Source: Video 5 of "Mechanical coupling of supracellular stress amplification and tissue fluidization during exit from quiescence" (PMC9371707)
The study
The authors grow confluent sheets of HaCaT cells, an immortalized human keratinocyte line, make them quiescent by removing serum, then give serum back. They use live imaging, traction force microscopy and modelling to study cell movement and mechanical forces in the sheet.

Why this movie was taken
It is part of the basic description of serum-restimulated sheets. Cells express mCherry-Histone H2B (red, nuclei) and were serum-depleted for 95 h, then restimulated with serum. Left: the wider microscope field, with a white square marking the cropped region. Right: close-up of that region, a group of about 20 to 40 cells, registered so that one selected cell stays in the middle of the frame; movement there is therefore relative to that cell. Coloured lines in later frames appear to be nuclear tracks; the available text does not explain their colours. 10x objective; 16 min between frames; clock in h:min, 00:00 to 31:12. Whether 00:00 is the moment of serum addition is not stated. Scale bar length not given in the available text.

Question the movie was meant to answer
After serum is returned, how do cells in a local group behave relative to their neighbours over time?

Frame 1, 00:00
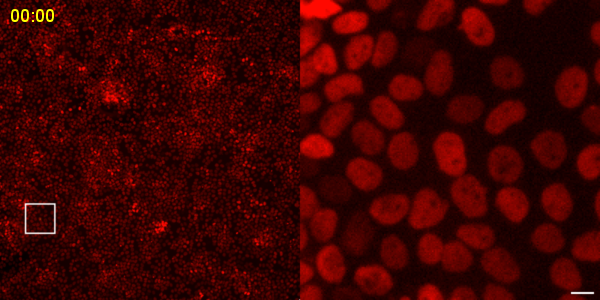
These HaCaT keratinocytes form a confluent sheet in which each cell grips its neighbours through cadherin junctions and the substrate through integrin adhesions, while actomyosin pulls on both. Only the chromatin is visible here, through mCherry-H2B, so each nucleus stands in for its cell, and the dark spaces between nuclei are probably mostly unlabelled cytoplasm or weakly expressing cells rather than holes.

After 95 h without serum, most cells should have left the cycle for quiescence. From other work, returned serum supplies growth factors and lipids that activate ERK and Rho-family GTPases within minutes to hours, promoting motility, and drive cells toward S phase many hours later. The experiment asks whether neighbours then move together, keeping their places, or slip past one another and exchange partners. Because the close-up follows one cell, shared migration cancels out there and only relative displacement remains.

At 00:00 the local group looks like a resting interphase epithelium: nuclei are smooth ovals with diffuse chromatin and darker spots, probably nucleoli, and none in the close-up is clearly mitotic. Their long axes point in varied directions, giving no sign of a common alignment. Differences in H2B brightness probably reflect expression level or nuclear height. One frame cannot show whether the cells are already moving.

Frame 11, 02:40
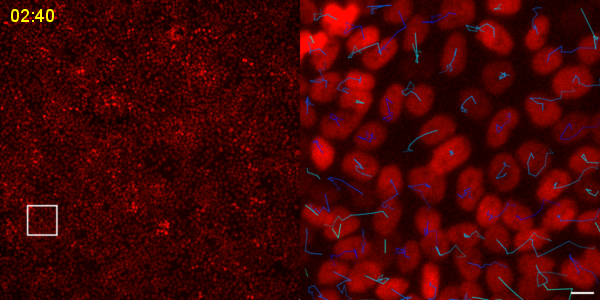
The sheet is active but not yet flowing as one. Many cells jostle within their own neighbourhoods, their tracks doubling back over less than a nuclear length. The followed cell turns its long axis, and the square marking its place in the wider sheet shifts by less than a nuclear length. This fits cells pulling in uncoordinated directions, probably through transient protrusions and fluctuating actomyosin tension, while junctions limit their travel.

A slower local compression overlies the jostling. Cells on the right and lower right move inward along longer tracks, while those on the left largely stay, so nuclei crowd together and occupy the sparse upper-right region. No clear mitosis appears, so immigration explains the crowding better than division; unevenly contracting or spreading cells nearby probably drive it.

Most neighbours keep their places, but after 02:08 one slides around the followed cell's upper-left flank, showing that local rearrangement is possible. In the study's separate force recording, traction and intercellular tension surge in scattered spots within about two hours of activation, before any visible flow. Serum-induced contraction is therefore a likely cause here, though this movie shows no forces and no serum-free cells.

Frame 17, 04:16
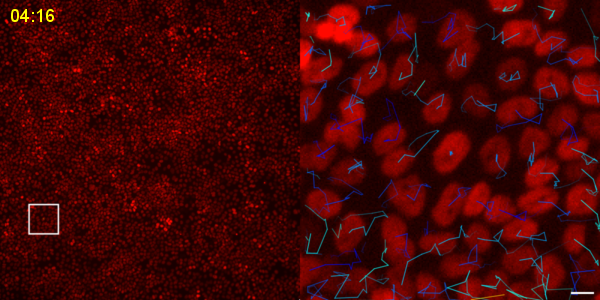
Neighbours now loosen on one side of the followed cell: local cohesion is elastic in places, but it gives way in others. The neighbour that slid around its upper-left flank reverses at about 03:28 and retreats to the lower left, so that earlier excursion was transient rather than a completed partner exchange. Junctions or recoiling tension could pull it back, though a new protrusion would do the same.

Also from about 03:28, several cells on the left and lower left shift outward together, one leaving the close-up, and wider unlabelled space, probably spread cytoplasm, opens between nuclei. The local compression has thus eased there, while the right side stays crowded. The followed cell's own drift, roughly half a nuclear length toward the upper right, explains only part of this separation. Neighbours probably pull as a small patch, but sheet-wide flow is not evident.

No clear division contributes. Some long track segments may be linking errors, so I rely on the nuclei themselves.

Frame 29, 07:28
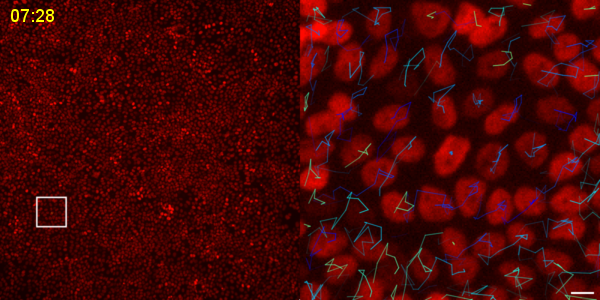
The sheet is beginning to flow, and it does so patch by patch. At 04:16 only a few per cent of the field moves faster than about one nuclear length per hour; by 05:20 about a fifth does, by 06:24 nearly half and by 07:28 about four fifths. The early movers are scattered, some of them behind the followed cell, and their headings still differ widely. The followed cell holds its place until 06:24, then travels about two nuclear lengths toward the upper right by 07:28. Its nearest neighbours stay within about half a nuclear length of it, so they must be moving with it.

The left-hand neighbours move first. Two retreat until about 05:20, then advance together toward the upper right, closing the gap before the followed cell sets off. That return shows the earlier loosening was largely reversible rather than lasting failure of cohesion.

This order fits local recruitment, with moving cells probably pulling or pushing through cadherin junctions and biasing their neighbours' protrusions and traction. In other epithelia, ERK waves and Merlin-dependent Rac polarity can do this. The many separate starting patches also fit a shared trigger that all cells receive at about the same time. I see no clear mitosis, so division need not explain this onset.

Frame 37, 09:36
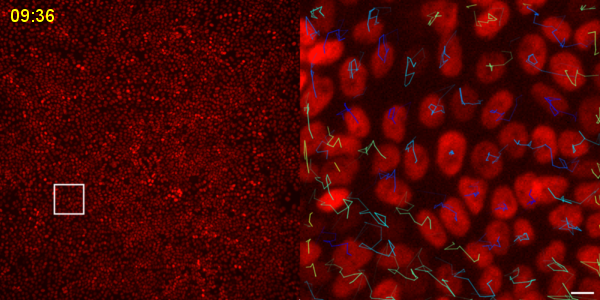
The sheet is now in sustained collective flow: by about 09:00 the whole field is moving and headings have largely aligned. The followed cell travels about five nuclear lengths toward the upper right in the wider field, somewhat faster after 08:16, yet most immediate neighbours shift by less than one relative to it. The distant bright cluster covers a similar distance but heads about 25 degrees more steeply upward. Trailing regions therefore run in toward cells ahead that have turned up, so the flow converges and probably compacts the sheet by several per cent.

The local patch also turns counterclockwise. Neighbours on the left drop, those below shift right and those above shift left, mostly after 08:48, and several nuclei, including the followed one, swing the same way. The sheet-wide gradient has the right sense but would turn the patch by only about two degrees, against about eight for the patch as a whole. Most of the turning thus probably comes from uneven pulling or polarity among close neighbours. The patch largely keeps its neighbours, as expected if cadherin junctions transmit these forces.

One lower-left cell slides almost a nuclear length beneath the group, so cohesion is not rigid. I see no clear division; crowded nuclei on the right probably overlap.

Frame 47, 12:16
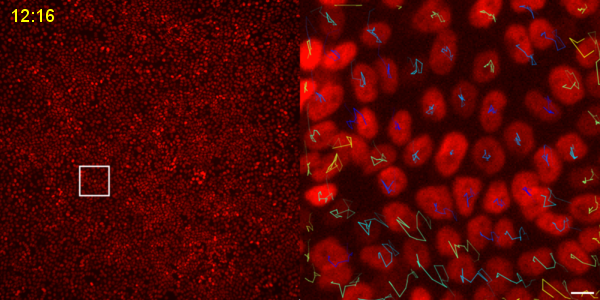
The sheet has become a faster, better-aligned stream, while its cells still jostle and slip locally. The followed cell travels steadily, about seven to eight nuclear lengths toward the upper right. The distant bright cluster, which earlier headed more steeply upward, now runs nearly parallel over a similar distance. Polarity has probably become coordinated across many cell diameters, through junctional force transmission or a shared cue.

Most immediate neighbours stay within half a nuclear length of the followed cell. The local turning partly reverses: cells below now lag leftward, left-hand neighbours edge up and some on the right drop, while the followed nucleus tilts toward its travel direction. One lower-left cell falls back by almost a nuclear length, showing that junctions permit slip, probably by remodelling.

Nuclei at upper left form a bilobed outline around 11:28–11:44, then separate; having overlapped before, they look like neighbours crossing in projection rather than dividing. I see no clear mitosis, so migration can account for this flow.

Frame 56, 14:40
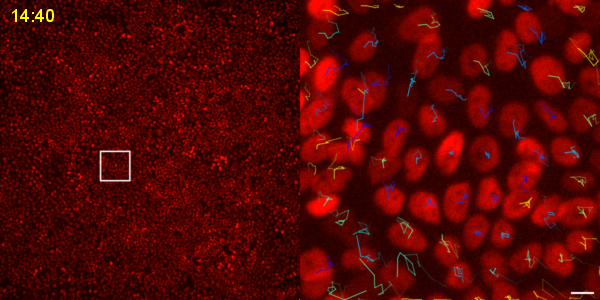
The sheet is now in steady, almost uniform flow, so long-range coordination holds while local slip continues beneath it. The followed cell travels about six nuclear lengths toward the upper right, close to its earlier pace, and the distant bright cluster covers nearly the same distance and direction. That match suggests cell polarities remain coupled over many cell diameters, though it cannot separate force transmission through junctions from a shared cue.

Within this stream the patch is slowly sheared, mainly after 13:20. Left-hand neighbours drop by up to about half a nuclear length, several on the right edge up and leftward, and a faint cell above slips left. The immediate right-hand neighbour barely moves, so the group deforms without dispersing, consistent with gradual junction remodelling.

At the upper left, nuclei crowd and overlap. The bright patch there is probably summed H2B signal rather than condensed chromatin, and the long track jumps look like identity swaps. I see no clear division.

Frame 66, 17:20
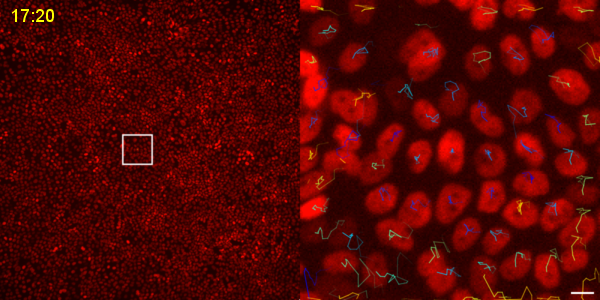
The sheet keeps streaming coherently, but its directions diverge again, and the local patch stretches without breaking up. The followed cell travels about seven nuclear lengths toward the upper right at a nearly constant pace. The distant bright cluster covers a similar distance on a flatter heading, roughly 20 degrees apart, so migration speed stays matched better than polarity does.

That difference fits the local strain: cells on the far upper right shift right and downward by up to about half a nuclear length, while lower-left cells lag leftward. Immediate neighbours mostly keep their places. Overlapping nuclei on the right separate as crowding eases, probably through junction-borne tension and cell spreading. Above the followed cell, two nuclei instead converge and overlap, most clearly after 16:00, so compression persists locally.

Some nuclei just below look broader, which could reflect flattening or growth during cell-cycle re-entry; H2B alone cannot distinguish these. I see no clear mitosis.

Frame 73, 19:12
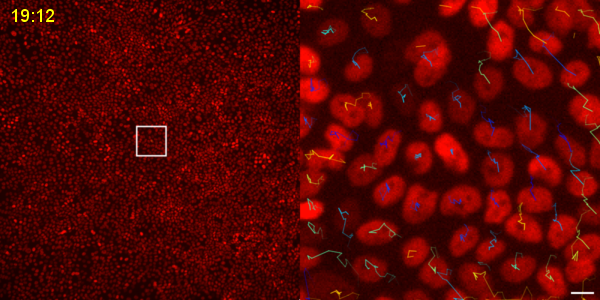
The sheet still flows together but has slowed by about a sixth since the previous stretch, and its directions diverge further, which now shears the patch clockwise. The followed cell travels about four nuclear lengths toward the upper right on a slightly flatter heading, while the distant bright cluster covers a similar distance almost straight right, slightly downward.

The local motion fits that gradient. Left-hand neighbours stay nearly in place, whereas right-hand cells drop by about half a nuclear length or more and some upper-right cells by about one. The outer upper-right cells move first, mainly after 18:08, and several nearer the followed cell shift most between 18:56 and 19:12. Across the wider sheet, too, cells furthest ahead have bent downward while those behind still climb. This order suggests a heading change passing rearward, probably through junctional pulling or crowding, though a passing polarity cue could do the same. The followed nucleus also tilts clockwise, its long axis turning with the tissue.

Most close neighbours keep their partners. Some nuclei below become indented, possibly under compression; I see no clear mitosis.

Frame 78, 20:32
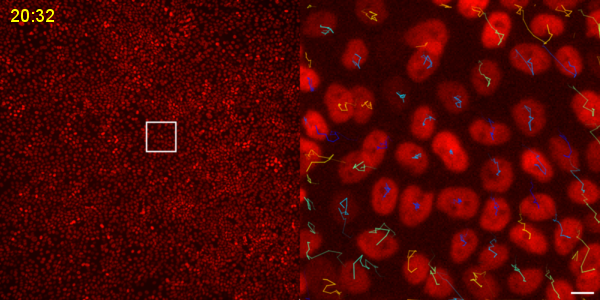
The migrating patch now loosens and spreads while the sheet keeps flowing at nearly its earlier pace. The followed cell travels about three nuclear lengths, right and slightly upward; the distant bright cluster covers a similar distance heading slightly downward, roughly 40 degrees apart.

Relative to the followed cell, neighbours above rise, many below drop and left-hand cells lag, mostly by a quarter to half a nuclear length. One left-hand cell falls back by nearly a full length. Upper-right cells thus partly reverse their earlier descent, so the patch is now stretched more than simply turned clockwise. Diverging polarities probably pull it open through cadherin junctions, with cells spreading to cover the extra area.

Relief of crowding supports this: the overlapping nuclei above begin to part, and one indented nucleus below rounds out, although another stays notched. Most partners remain adjacent, and I see no clear mitosis, so cell number is not visibly offsetting the stretch.

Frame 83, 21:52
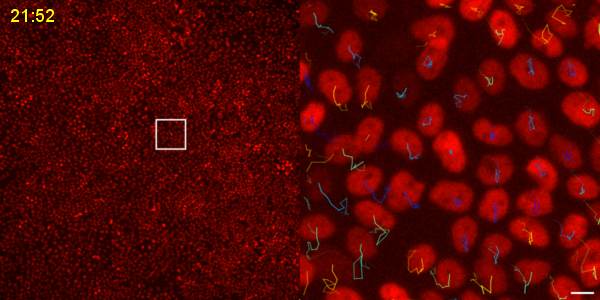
The loosened patch now recompacts on one side while the sheet keeps flowing at nearly the same pace, so its spreading was uneven and partly reversible. The followed cell travels close to three nuclear lengths, right and slightly upward; the distant bright cluster covers slightly more, heading downward, so polarities still diverge by about 35 degrees.

Relative to the followed cell, left and lower-left neighbours rise while upper-right cells drop, renewing the clockwise shear. Outer lower-left cells climb from about 21:04, some by nearly a nuclear length, and cells nearer the followed one follow mainly after 21:20. This order fits pushing or junctional pulling passed inward, though a travelling polarity cue could produce it too. Nuclei crowd there, while a wider, probably cytoplasm-filled space opens just below.

Two nuclei on the right become more indented and the one below stays notched, possibly from compression. The overlapping pair above remains joined in projection, so its parting was not sustained. I see no clear mitosis.

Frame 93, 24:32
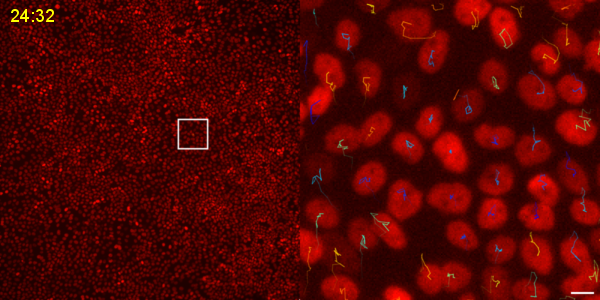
The sheet keeps flowing and the patch turns further clockwise within it, largely keeping its neighbours. The followed cell travels five to six nuclear lengths at a similar pace, its heading bending from slightly upward to slightly downward, as the distant cluster's did earlier. That delay fits polarity reorienting gradually across the sheet, by junctional force or a shared cue; the cluster has since left the field.

Relative to the followed cell, right-hand neighbours drop by about half a nuclear length while several on the left rise. Upper-right cells drop first, from about 22:24, and some cells below them follow by 23:12–23:44, again suggesting transmission through neighbours.

Crowding eases locally: the overlapping nuclei above separate by 23:12, and two notched nuclei become fuller, so those indentations were reversible. Another becomes notched at upper right.

A small, dense H2B-bright body appears over a nucleus at the upper edge at 23:12, lies more than two nuclear lengths away by 23:28, then sits beside a faint neighbour through 24:16 and is gone by 24:32. No cell in the layer moves that far in one interval, and the nuclei beneath stay intact. It is probably condensed chromatin from a dead or dying cell loose above the sheet, carried over it rather than formed in this patch; no daughter nuclei appear to support division.

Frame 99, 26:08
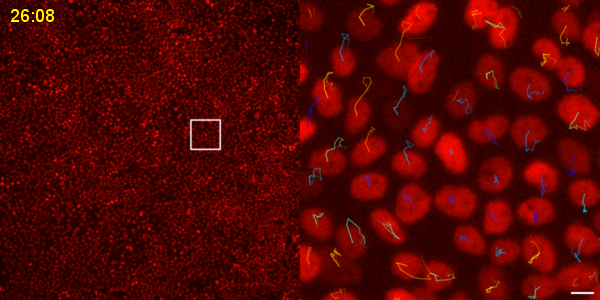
The sheet keeps flowing at an unchanged pace, but the patch now turns back counterclockwise, so its earlier clockwise turn was at least partly reversible. The followed cell travels about three and a half nuclear lengths, almost straight right and slightly downward.

Relative to it, upper-left neighbours drop from about 25:04, several by nearly a nuclear length. Right-hand neighbours rise by up to half a length, mostly after 25:20, and several just below edge right. Downward headings appeared earlier in cells ahead and then in the followed cell. Trailing cells now take them up as those ahead swing back, which suggests a polarity change passing rearward, perhaps through junctional pulling, though a moving cue or elastic recoil could also produce it.

Crowding redistributes: a touching pair on the right separates, while two nuclei above converge and overlap. Most neighbours keep their partners, and I see no clear mitosis.

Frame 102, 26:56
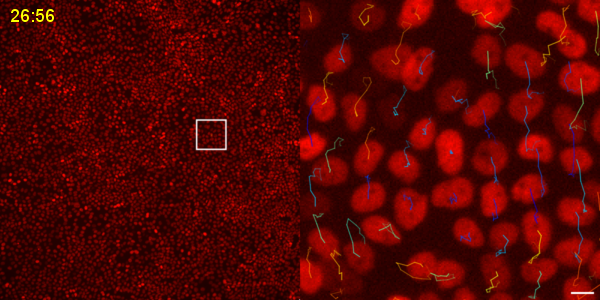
The patch keeps shearing counterclockwise while its cells stay together, extending the reversal into a smooth gradient across the group. The followed cell travels a little over one nuclear length almost straight right, at a similar or slightly lower pace than before. Relative to it, the nearest right-hand neighbours rise by about half a nuclear length and those farthest right by nearly a full one, climbing throughout the interval, while left-hand cells drop by up to about a third.

Cells ahead therefore head more upward as the followed cell's slight downward drift levels off. This supports a heading change spreading rearward, probably by junctional pulling, though a moving polarity cue would also fit.

One elongated, waisted nucleus to the upper right tilts with the tissue, but the followed nucleus turns clockwise to lie across its path. Its orientation is therefore not set passively by local shear; its own cytoskeleton or uneven neighbour contacts may turn it. I see no clear mitosis.

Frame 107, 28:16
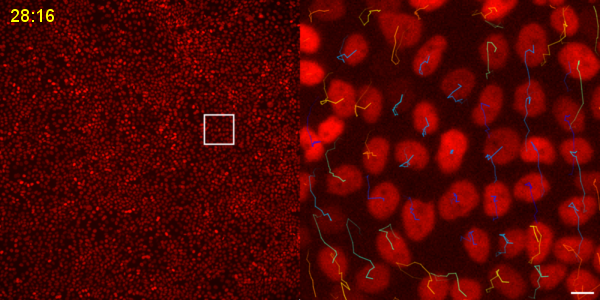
The sheet keeps flowing, but the counterclockwise shear fades and the patch now shortens along its path while widening across it. The followed cell travels about two and a half nuclear lengths, heading first almost straight right and then bending clearly upward after 27:44. Cells ahead turned upward earlier, so this supports a heading change passing rearward, by junctional pulling or a moving polarity cue.

Relative to the followed cell, left-hand neighbours close in by up to about half a nuclear length, mostly from 27:44. Meanwhile many cells above rise and many below drop, widening the space beneath. Trailing cells probably push or crowd forward, and the tissue yields sideways. The overlapping pair above separates by 27:44, consistent with this stretch.

Two bright nuclei touch at the far left, but the second enters from outside the close-up and neither looks condensed, so crowding fits better than division. I see no clear mitosis, and most close neighbours keep their partners.

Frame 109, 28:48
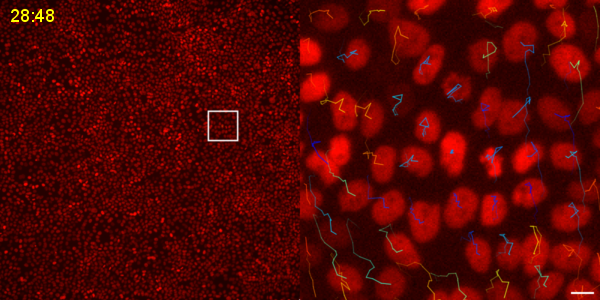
At least one neighbour now enters mitosis, the first clear sign of cell-cycle progression in this patch. The cell immediately right of the followed one has a broad, smooth nucleus at 28:16. Its H2B-labelled chromatin becomes mottled by 28:32 and condenses into a small, dense, irregular mass by 28:48, as expected from prophase to prometaphase or early metaphase. A second cell, just above, also becomes coarse and ragged by 28:32 and stays so, probably prophase or prometaphase. Dying cells condense too, so separating chromosomes would settle it. Both probably re-entered the cycle many hours earlier, after serum returned.

The sheet does not stop: the followed cell moves about one and a half nuclear lengths toward the upper right. Relative to it, left-hand cells drop by up to about half a nuclear length and right-hand cells shift inward. One upper-right cell approaches the condensing neighbour, perhaps yielding to crowding or filling space as that cell rounds.

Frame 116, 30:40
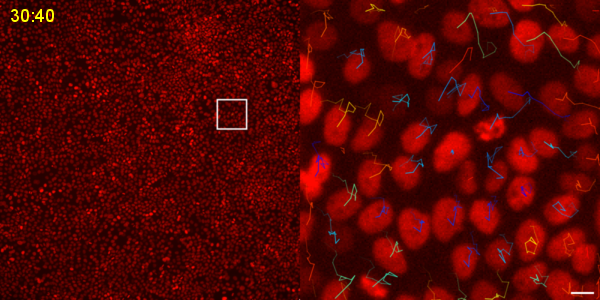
Cells are now completing division while the sheet keeps moving, so proliferation and migration overlap. The ragged cell above divides first: its chromatin forms a narrow H2B bar at 29:04, separates into a bright mass moving upward and a faint partner by 29:20, and leaves two small, faint nuclei by 29:36. The condensed neighbour on the followed cell's right takes longer. It stays dense through 29:52, broadens at 30:08 and appears as two small, smooth nuclei by 30:24. This rules out death in both: their chromosomes segregated and are decondensing.

More cells follow. One nucleus to the upper right, smooth at 30:24, is clumped and ring-like by 30:40, as in prometaphase; another at lower left condenses from about 30:08 and is probably mitotic. Such clustering fits cells released from quiescence roughly together, though neighbours could be influencing each other.

The followed cell travels about three to four nuclear lengths at a similar pace, now more upward than rightward. Upper-right cells shift leftward and up by about one length relative to it, renewing the counterclockwise shear. Its nucleus tilts toward its heading.

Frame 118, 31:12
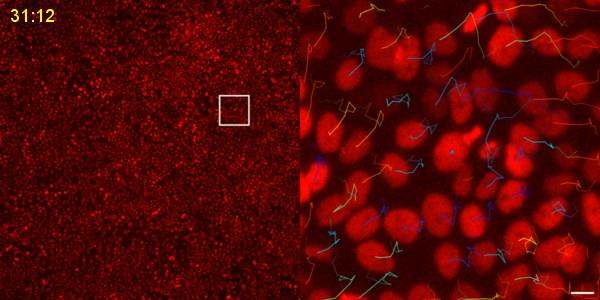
The neighbour caught in prometaphase at 30:40 now completes chromosome segregation. Its ring-like chromatin gathers into a compact H2B bar by 30:56, the metaphase plate. By 31:12 there are two dense masses, one touching the followed nucleus, which have parted roughly at right angles to that plate. Prometaphase to anaphase thus takes about half an hour, confirming division rather than death. At the upper edge another nucleus, already mottled at 30:40, condenses by 30:56 and forms a narrow bar by 31:12, probably a metaphase plate. The lower-left mitotic candidate is carried to the edge of the close-up, so its outcome is unseen.

The sheet keeps moving: the followed cell travels slightly over one nuclear length, more upward than rightward. Most neighbours lag leftward by about a quarter to half a length, so it edges ahead of the patch without losing its immediate neighbours. The wider field is now less aligned than at any time since flow was established, with trailing cells heading slightly down and leading ones steeply up. Division therefore proceeds inside a migrating, still cohesive epithelium. In other serum-restimulated HaCaT sheets mitosis begins 25–30 h after serum [PMC6131553], so clustered mitoses this late fit a shared return from quiescence, though this movie alone cannot prove that cause.

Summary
Quiescent HaCaT keratinocytes, coupled by cell-cell junctions and gripping their substrate, turned from a restless but non-travelling sheet into a migrating one. Cells first jostled, and the patch compressed and loosened with little net travel. Flow then began in scattered patches: about a fifth of the field moved by 05:20, four fifths by 07:28 and all by about 09:00. The followed cell joined after 06:24, behind its left-hand neighbours. Speed peaked near 10–12 h at about two and a half nuclear lengths per hour, then settled roughly 30% lower. The stream was best aligned around 11:00–14:40; headings later diverged and bent, most strongly at the end. The followed cell ended roughly 50 nuclear lengths from its start, while the patch sheared clockwise (19:12–24:32), swung back (from about 25:04) and deformed without scattering. Junctions probably transmit force and align neighbours' polarity, though a shared cue is possible. Mitosis became clear only from about 28:32, with chromosomes segregating at 29:20, by 30:24 and at 31:12, while migration continued. In other serum-restimulated HaCaT sheets speed peaks at 8–16 h and mitosis starts at 25–30 h [PMC6131553]; this order fits.

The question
Local cells first move independently within their neighbourhoods, then travel together, mostly keeping their places. By 09:36 the followed cell had moved several nuclear lengths while most immediate neighbours shifted by less than one relative to it. From 21:52 to 28:16, during about eleven further nuclear lengths of travel, six close neighbours that could be followed throughout each stayed within about a third of a nuclear length of their starting distance from it. Cohesion is not rigid: some cells slip, nuclei overlap and part, and the patch shears; by 31:12 division adds new neighbours. The movie answers clearly for this patch, but only partly overall. It follows one group, leaves the timing of serum addition unstated, and shows neither junctions nor forces. The study's companion recordings help with cause: a serum-free sheet shows no detectable flow while a restimulated one streams toward the middle of its well, and in another restimulated sheet traction surges within about two hours and has largely subsided by about seven. Those sheets are separate, and at least the flow comparison used a shorter starvation.

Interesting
1. Cells ahead changed heading before those behind, twice. The downward bend crossed about 50 nuclear lengths of sheet in roughly ten hours (about 16:40–27:00), and an upward bend followed from about 24:00. A polarity or tension change may pass rearward, or the centre toward which the sheet flows may shift. I am fairly sure of the order, not the cause. Sheet-wide velocity maps with ERK and traction imaging, before and after blocking E-cadherin or ERK, would test it.

2. Several neighbours divided within about three hours (28:32–31:12), after none clearly had. Shared release from quiescence, or local stretch, could explain this. I am sure of three divisions, less sure they are unusually clustered. FUCCI reporters across the field and varied serum timing would separate these explanations.

3. Nuclei became notched as neighbours crowded, and some rounded out later (19:12–24:32). Crowding may deform nuclei reversibly, possibly signalling through YAP. I am fairly sure of the shape change, unsure of its cause, since overlap in projection can mimic notches. Confocal imaging of lamin, membranes and YAP, with myosin inhibition, would test it.

